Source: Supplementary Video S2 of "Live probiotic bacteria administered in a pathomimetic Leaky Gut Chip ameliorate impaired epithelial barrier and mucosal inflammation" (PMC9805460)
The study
The authors grow human intestinal Caco-2 epithelial cells as three-dimensional layers in a microfluidic gut-on-a-chip with medium flow, cyclic stretching and an oxygen gradient. They treat the cells for 3 days with the pro-inflammatory cytokines TNF-α and IL-1β (100 ng/mL each), stop the cytokines, add live probiotic bacteria to the upper (luminal) channel, and ask what the bacteria do to the epithelium.

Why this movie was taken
It is a live view of the co-culture on Day 3 with VSL#3, a commercial mixture of 8 probiotic strains; a companion movie shows a single Lactobacillus strain. It is a single-panel, label-free, greyscale DIC recording (25× water-immersion objective), with no fluorescent marker. Both epithelial cells and bacteria may be in view. The methods give live recording at 20 frames per second; the playback speed of this file is not stated. No clock or scale bar is visible in the first and last frames.

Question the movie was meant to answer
Where are bacteria found relative to the epithelium, and what are they and the epithelial cells doing over the recording?

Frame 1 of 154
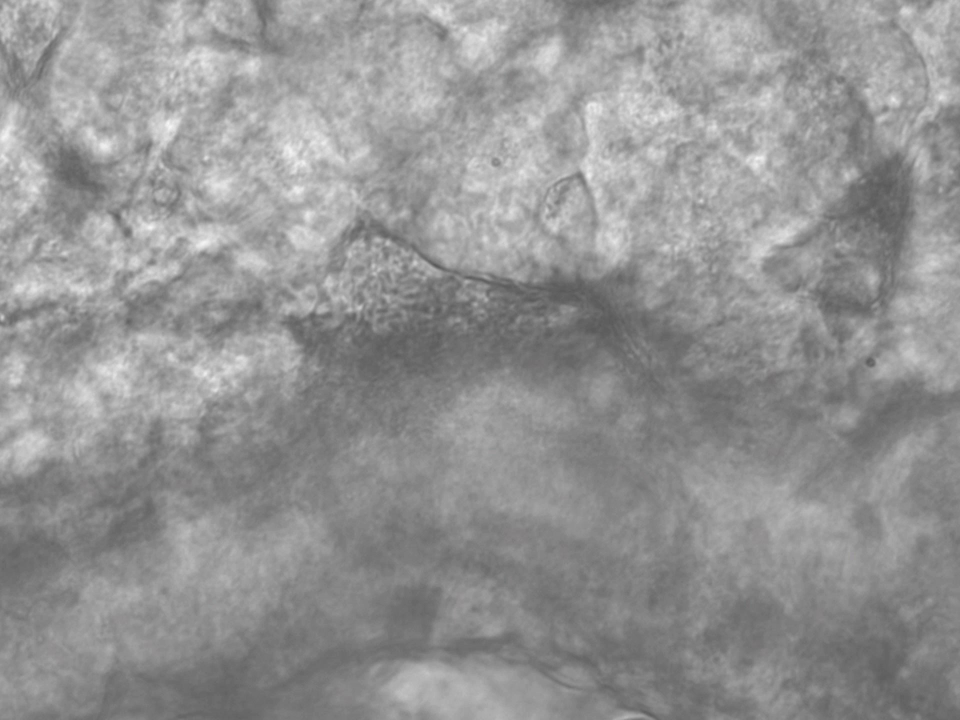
Caco-2 cells in a gut-on-a-chip polarise and, under flow and stretching, fold into villus-like mounds: microvilli and tight junctions face the lumen, and crevices between mounds are sheltered from flow. TNF-α and IL-1β are known to loosen those junctions, largely through NF-κB and myosin light-chain kinase. The experiment asks whether live VSL#3 bacteria, three days into co-culture, settle on this previously inflamed epithelium and how the two behave together.

The epithelium here is still a thick, uneven layer: rounded, granular cell masses meet along dark creases, and much of the tissue lies out of focus, as expected of a three-dimensional fold crossed by one focal plane. Against the sharp edge of one mound, a wedge-shaped recess holds tightly packed, short, worm-like grains, finer and more uniform than the neighbouring cytoplasm. These are probably bacteria crowded into a crevice beside the epithelial surface. Packed cell granules or brush border seen face-on could look similar, and DIC alone cannot identify strains or show whether the cells are alive.

One frame cannot show movement. The lactobacilli, bifidobacteria and streptococcus in VSL#3 are generally non-motile, so jiggling in place would suggest Brownian motion of loosely held bacteria, drift would suggest flow, and stillness would suggest firm packing or attachment.

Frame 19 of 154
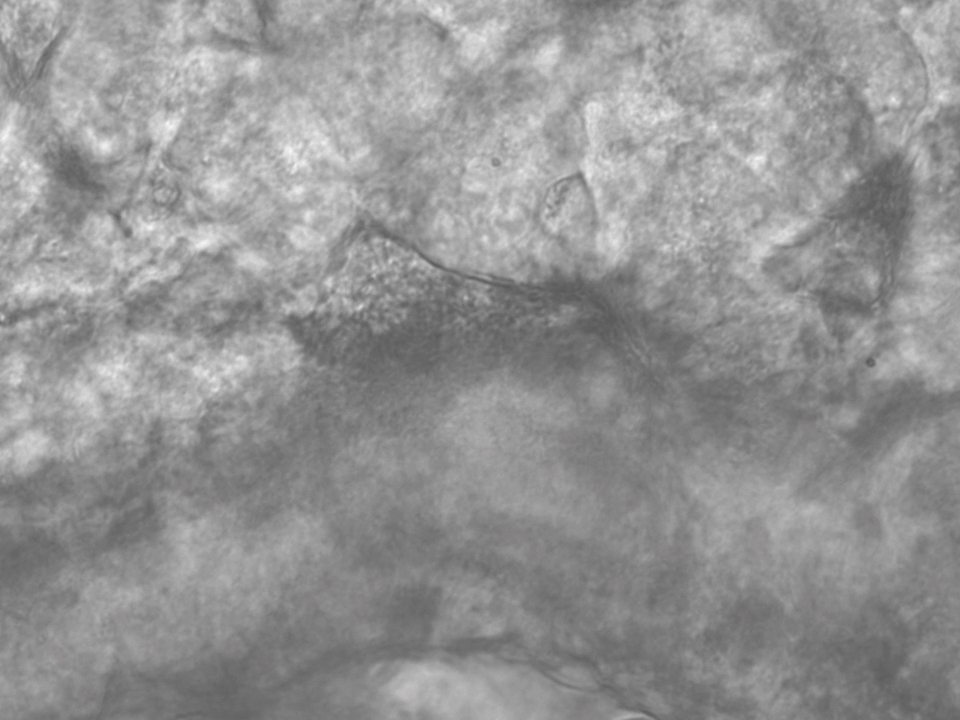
The grains in the recess are restless while the epithelium around them holds still. Over this interval their fine pattern changes substantially (similarity about 0.7, against 0.97-0.99 for neighbouring epithelium), yet the packed patch keeps its outline against the mound's sharp edge, with no streaming or net spread. If playback matches the 20 frames per second recording, this is about 0.9 s. A free micrometre-sized cell in water diffuses roughly its own length in that time, so Brownian jostling of non-motile bacteria would probably suffice, without swimming. Part of the pattern persists, which points to crowding, some held cells, or fixed tissue seen through the crowd.

The same restlessness extends beyond the sharp patch into the shaded, out-of-focus zone below it, so the population probably continues into another depth of the fold, unless blur from the crowd spreads there. A few grains in a small shadowed gap near a ring-shaped body also shift.

This strengthens the reading of bacteria in a crevice and weakens the brush-border alternative, since microvilli seen face-on should keep their arrangement. Jiggling granules inside a swollen or dying cell remain possible. The lack of drift suggests shelter from flow, if flow was running. The epithelial borders do not move, as expected over so short a time; this says nothing about barrier recovery.

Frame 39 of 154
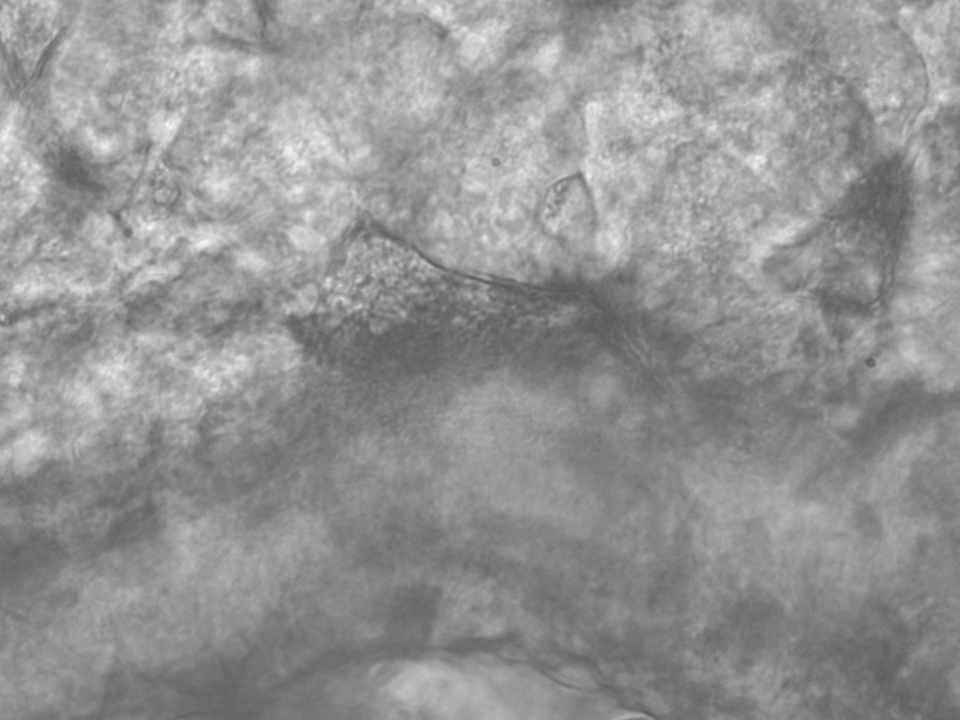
The bacteria-like grains keep jostling inside the same crevice, so the crowd seems to be in a steady state: individuals rearrange, but the group neither disperses nor advances. Grain patterns in the broad part of the recess and along its narrow tail under the mound's edge change partly, while the boundary stays put and no stream leaves along the edge. Loosely packed, non-motile cells would behave this way with or without confining walls, mucus or matrix, because about 1 s is too short for diffusion to spread a crowd of this width visibly. The outer margin changes no less than parts of the interior here, so nothing yet marks out attached cells; bacteria tethered at one end, or lying beneath loose ones, would be hard to tell from free ones.

A small pocket in the neighbouring mound holds a few dark grains that remain clustered near one wall. It could be a gap with trapped bacteria or a vacuole with debris.

The epithelium shows no visible contraction, shedding or retreat from the bacteria. At about 1 s, if playback is real time, neither bacterial growth nor epithelial repair could be seen.

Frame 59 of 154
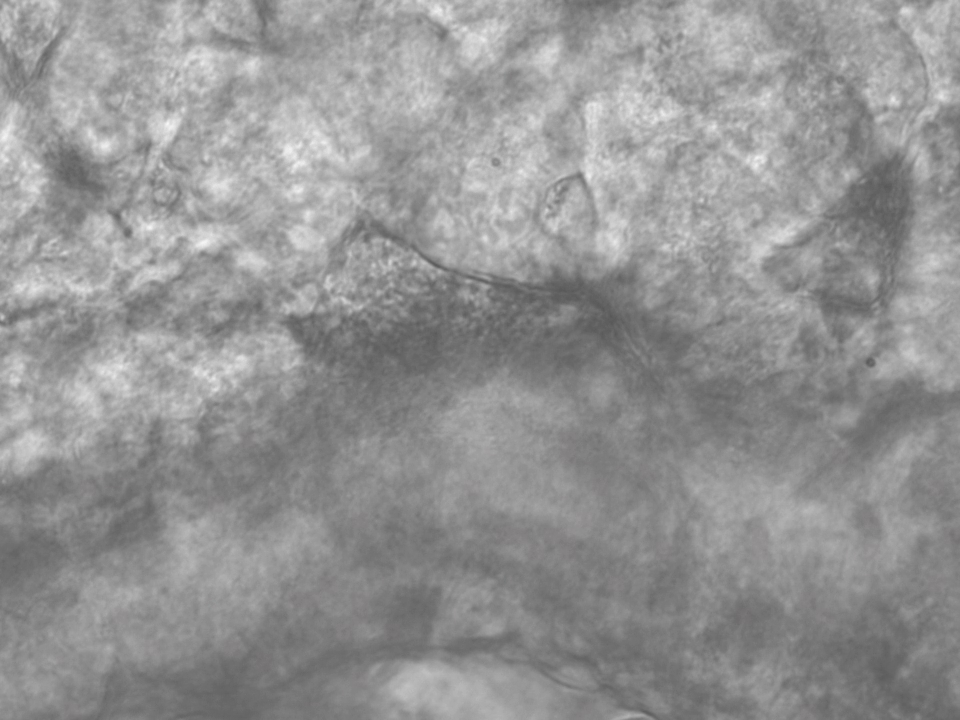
The bacteria-like crowd is still in the same steady state, rearranging inside its crevice without gaining or losing ground. Few grains can be followed for long, and the texture changes in the broad part and the tail, yet the group shows no shared direction and the mound's edge does not shift. The grains in the small neighbouring pocket stay clustered along the same wall, so shaking of the whole chip is unlikely to explain the crowd's restlessness. Those pocket grains may be attached, or simply held in something more viscous.

Brownian jostling needs no metabolism, so this motion does not show that the bacteria are alive. If they are, their closeness to the epithelium would let lactate, acetate and secreted factors reach it by diffusion. In mouse ileum, medium conditioned by VSL#3 lowers paracellular permeability before inflammation sets in, but not once disease is established (PMC3405026); for another lactobacillus, secreted polyphosphate protects the mouse intestinal barrier through p38 MAP kinase (PMC3156119). Nothing here reports junction state.

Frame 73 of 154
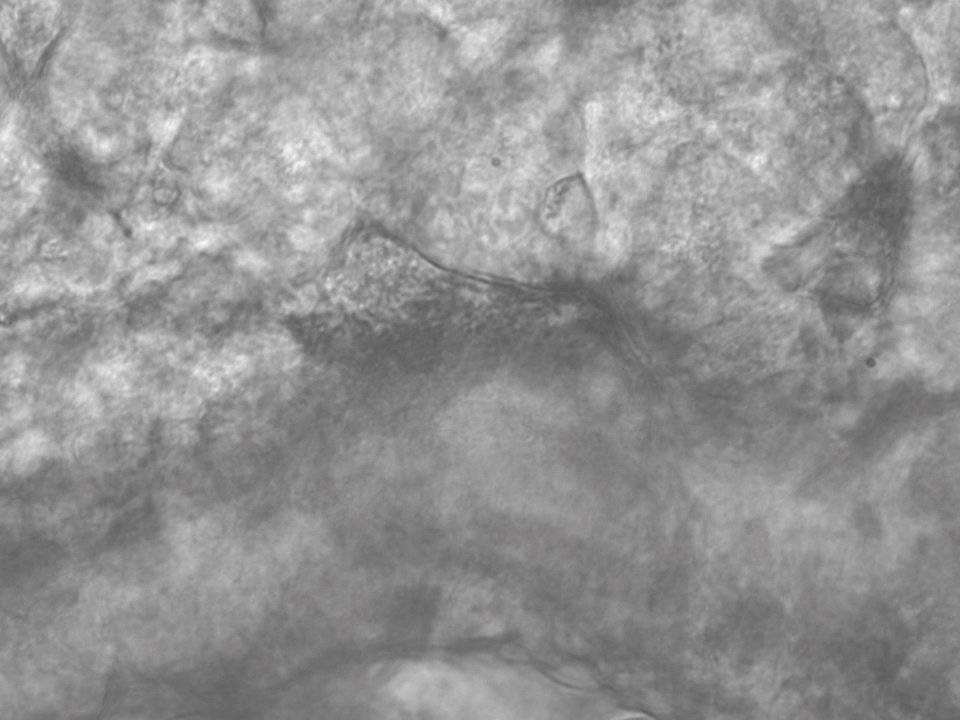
The bacteria-like crowd keeps rearranging inside its crevice, again without net spread or a stream leaving it, though under a second is too short to show whether walls confine it. Toward the narrow tail and the shaded lower margin the grains look somewhat more streak-like, while the texture of the epithelium hardly changes. A focus shift of the whole field is therefore not needed; short rods turning side-on or lining up by chance would do it, and the streakiness already rises and falls this much within the interval. I would not read it as elongation, growth or a lasting new arrangement. The mound's edge keeps the double contour it had from the start, probably the near and far rims of the fold or an optical fringe along it.

The pocket's grains remain along their wall, and the neighbouring epithelial creases hold position. The mound shows no pulling away, bulging or shedding. At about 0.7 s, if playback is real time, this indicates only mechanical stability beside the bacteria, not tolerance or healing.

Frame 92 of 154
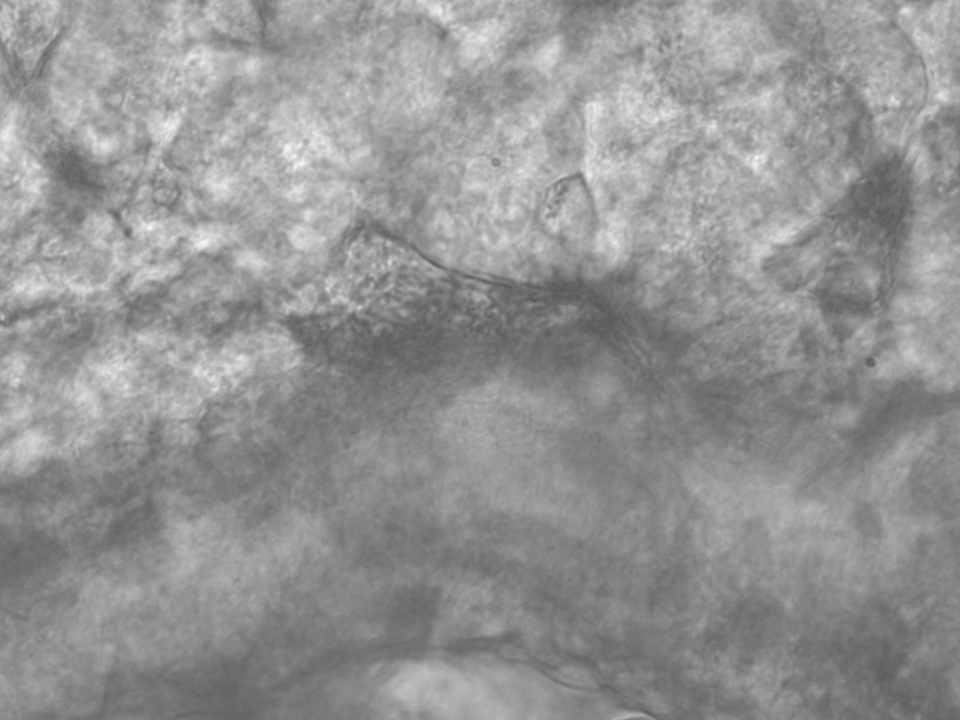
The bacteria-like crowd is still rearranging within its crevice, with no net advance, dispersal or outflow. The turnover reaches the shaded lower margin and the narrow tail, where short grains and streaks appear and fade from moment to moment without the mix becoming more streak-like overall. Short rods tilting and moving through the focal plane would probably give this alternation, as dots when end-on and streaks when side-on. Overlapping cells could look similar, and the whole field softens very slightly here, so the streaks still do not identify strains.

Moving material therefore seems to occupy much of the crevice rather than only its broad part, though a firmly attached layer could lie hidden beneath it. The pocket's grains remain along their wall, and the epithelium shows no retraction or shedding beside the crowd, so this interval adds no sign of an epithelial response.

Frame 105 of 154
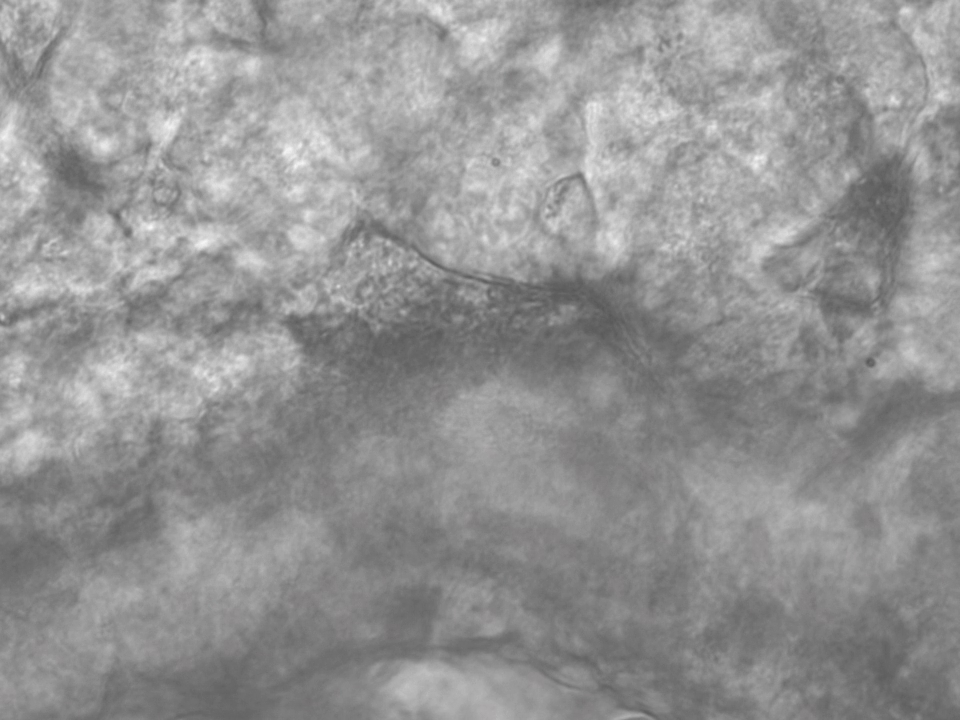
The bacteria-like crowd remains in the same steady state, with its grains reshuffling inside the crevice and no net spread, stream or escape along the mound's edge. The grains in the broad part look slightly more dot-like as the interval ends, and they sharpen a little at the same time, as the epithelium also does faintly. Independent tumbling should keep the mix of end-on and side-on rods roughly constant, so this small shared shift may be mostly focus, although the reshuffling itself is too irregular for focus alone to explain.

In the narrow tail, a small rounded, dark-rimmed body just under the mound's edge stands out more clearly while grains around it rearrange. It has kept its place since the start, so it is probably something larger or held, such as a cell fragment, a fixed clump or a bulge of the epithelial surface.

The pocket's grains stay along their wall, and the epithelium beside the crowd neither retracts nor sheds. At about 0.65 s, if playback is real time, the interval says nothing new about bacterial viability or about barrier repair.

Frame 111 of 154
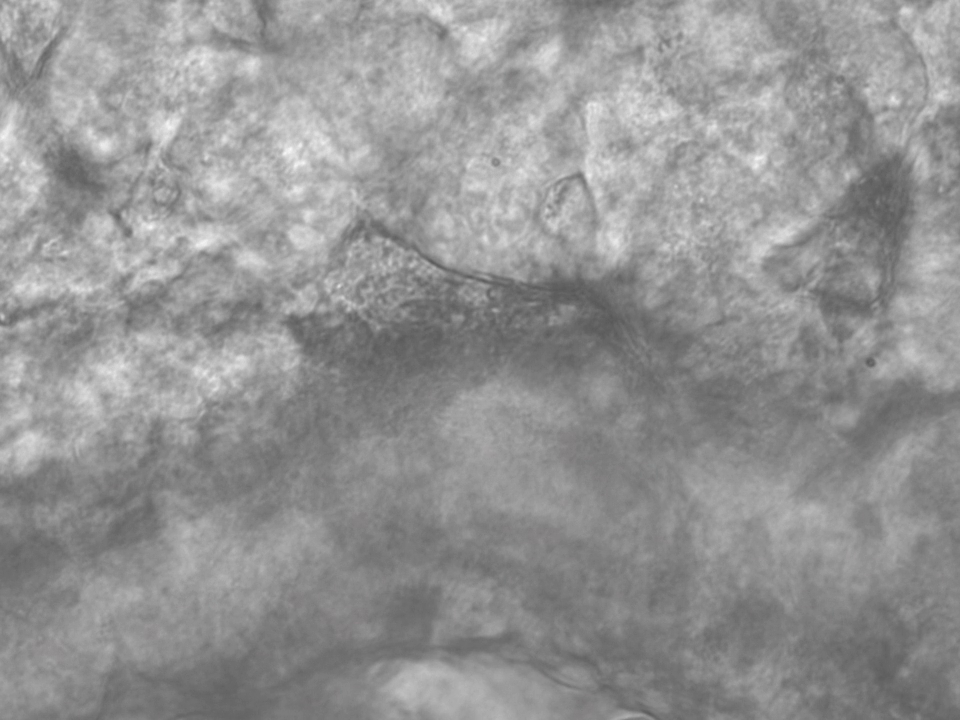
The bacteria-like crowd keeps jostling inside its crevice. Over this very short interval, about 0.3 s if playback is real time, most of the grain pattern in the broad part persists, but it changes more than the epithelium beside it (similarity 0.90 against 0.98). A micrometre-sized cell in water would diffuse roughly half a micrometre in that time, so Brownian motion of crowded, non-motile bacteria probably suffices. Dots and short, curved streaks are mixed in about the same proportion as when the interval began.

At the crowd's outer margin, away from the mound's sharp edge, a few bright points keep their place while grains deeper in the patch rearrange; the margin changes less than the interior. They may be bacteria held against the epithelium, but granules in the epithelial cells themselves would look the same. The mound's edge and the neighbouring creases stay still, so the epithelium again shows no mechanical response.

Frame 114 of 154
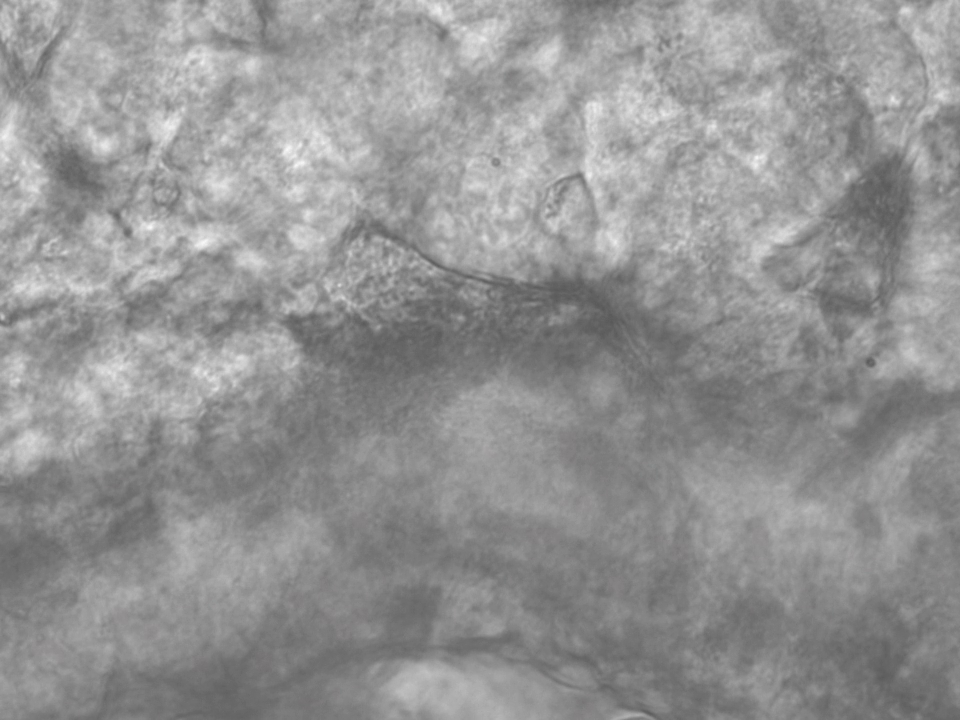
The bacteria-like crowd is in the same steady state, still jostling inside its crevice over about 0.15 s, if playback is real time. Between neighbouring frames the grains in the broad part change only locally, as dots and short streaks brighten, fade or join differently, and they show no common direction. Brownian motion would move a free micrometre-sized cell only a few tenths of a micrometre in this time, so small shifts and tilts of crowded, non-motile bacteria probably suffice, although some of the flicker may be noise.

The bright points along the crowd's outer margin, and the margin's jagged outline, again hold their place while deeper grains change. This fits a held fringe around a looser interior, but fixed epithelial granules remain just as plausible, and so short a time cannot prove attachment. The mound's edge and nearby creases do not move, so no epithelial response is visible.

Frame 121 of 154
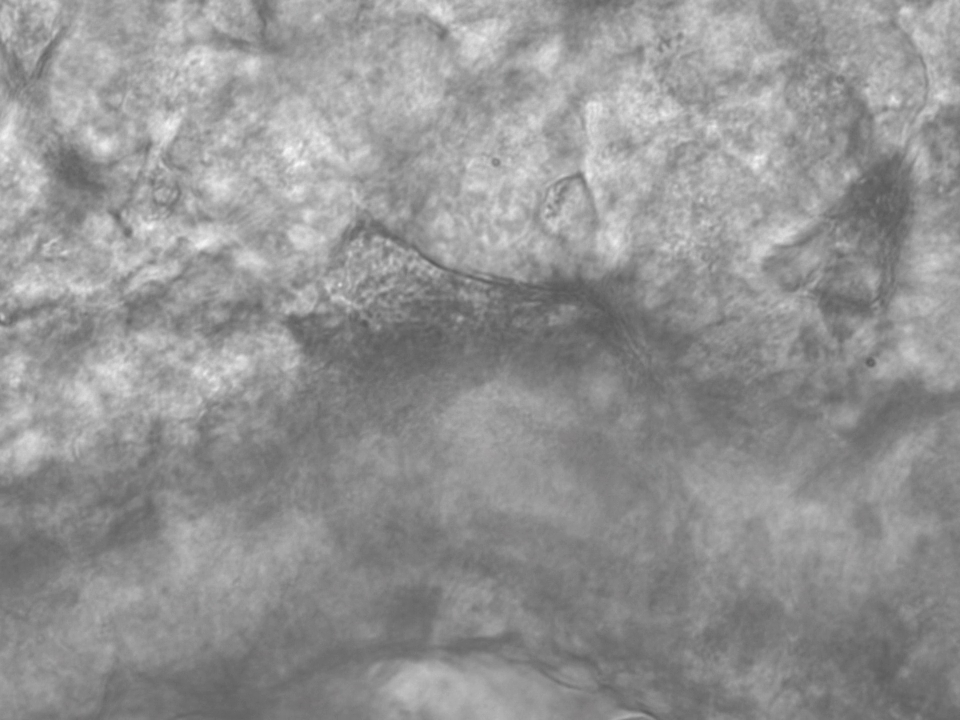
The bacteria-like crowd continues jostling in its crevice, with no sign of active swimming. Over about 0.35 s, if playback is real time, dots and short streaks in the broad part rearrange locally, and none can be seen darting across the patch or out of it. Swimming bacteria elsewhere commonly cover several body lengths in that time, so this fits the non-motile lactobacilli, bifidobacteria and streptococcus of VSL#3, although dense crowding could slow or hide a swimmer, and a faint one would be missed.

Along the outer margin, bright points and a short branching streak stay in nearly the same place while the interior turns over. One point dims and then recovers, but the whole field softens and re-sharpens over the same moments, so this need not be a bacterium rocking on an attachment; cells held by mucus or matrix, or epithelial granules beneath moving bacteria, could look the same. The mound's edge, the neighbouring creases and the pocket's grains hold position, so the epithelium still shows no mechanical response.

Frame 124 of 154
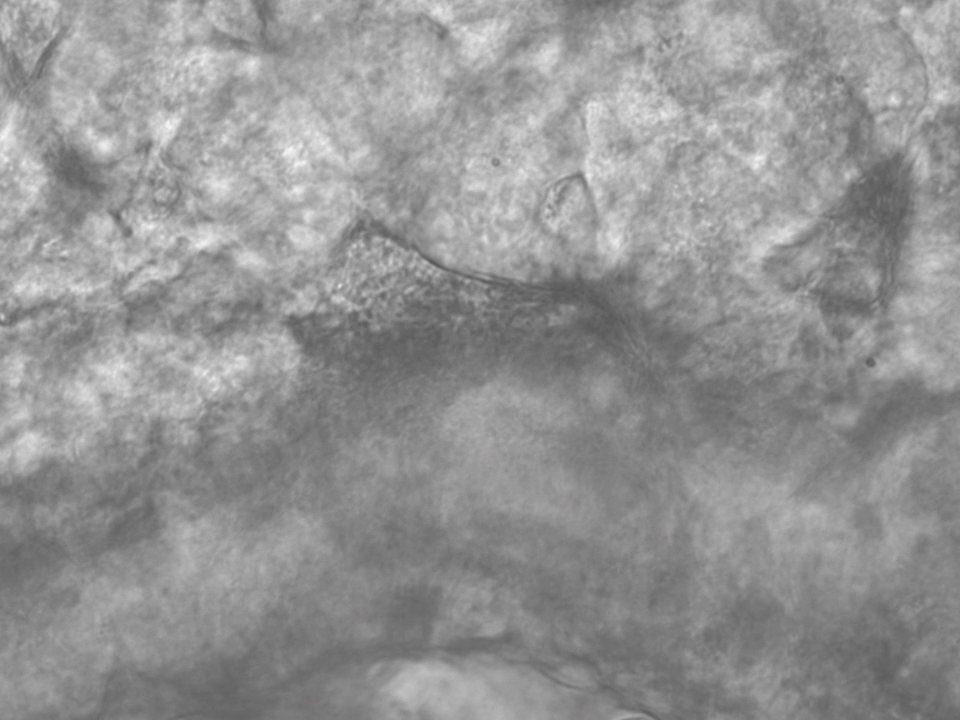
The bacteria-like crowd did not visibly change state over about 0.15 s, if playback is real time. Its grains still make small local rearrangements inside the crevice, with no shared direction, darting cell or outflow, as expected of crowded, non-motile bacteria jostled by Brownian motion.

At the outer margin, one bright point brightens steadily in the same place while its neighbour, about two grain widths away, fades. Opposite changes so close together are hard to put down to a field-wide flicker, so small bodies probably rocked or moved through the focal plane there. A bacterium on a tether and a free one passing in depth could both do this, so attachment remains unproven. The mound's edge, creases and small pocket hold still, which shows only that the epithelium is mechanically steady; junction repair would be neither fast enough nor visible here.

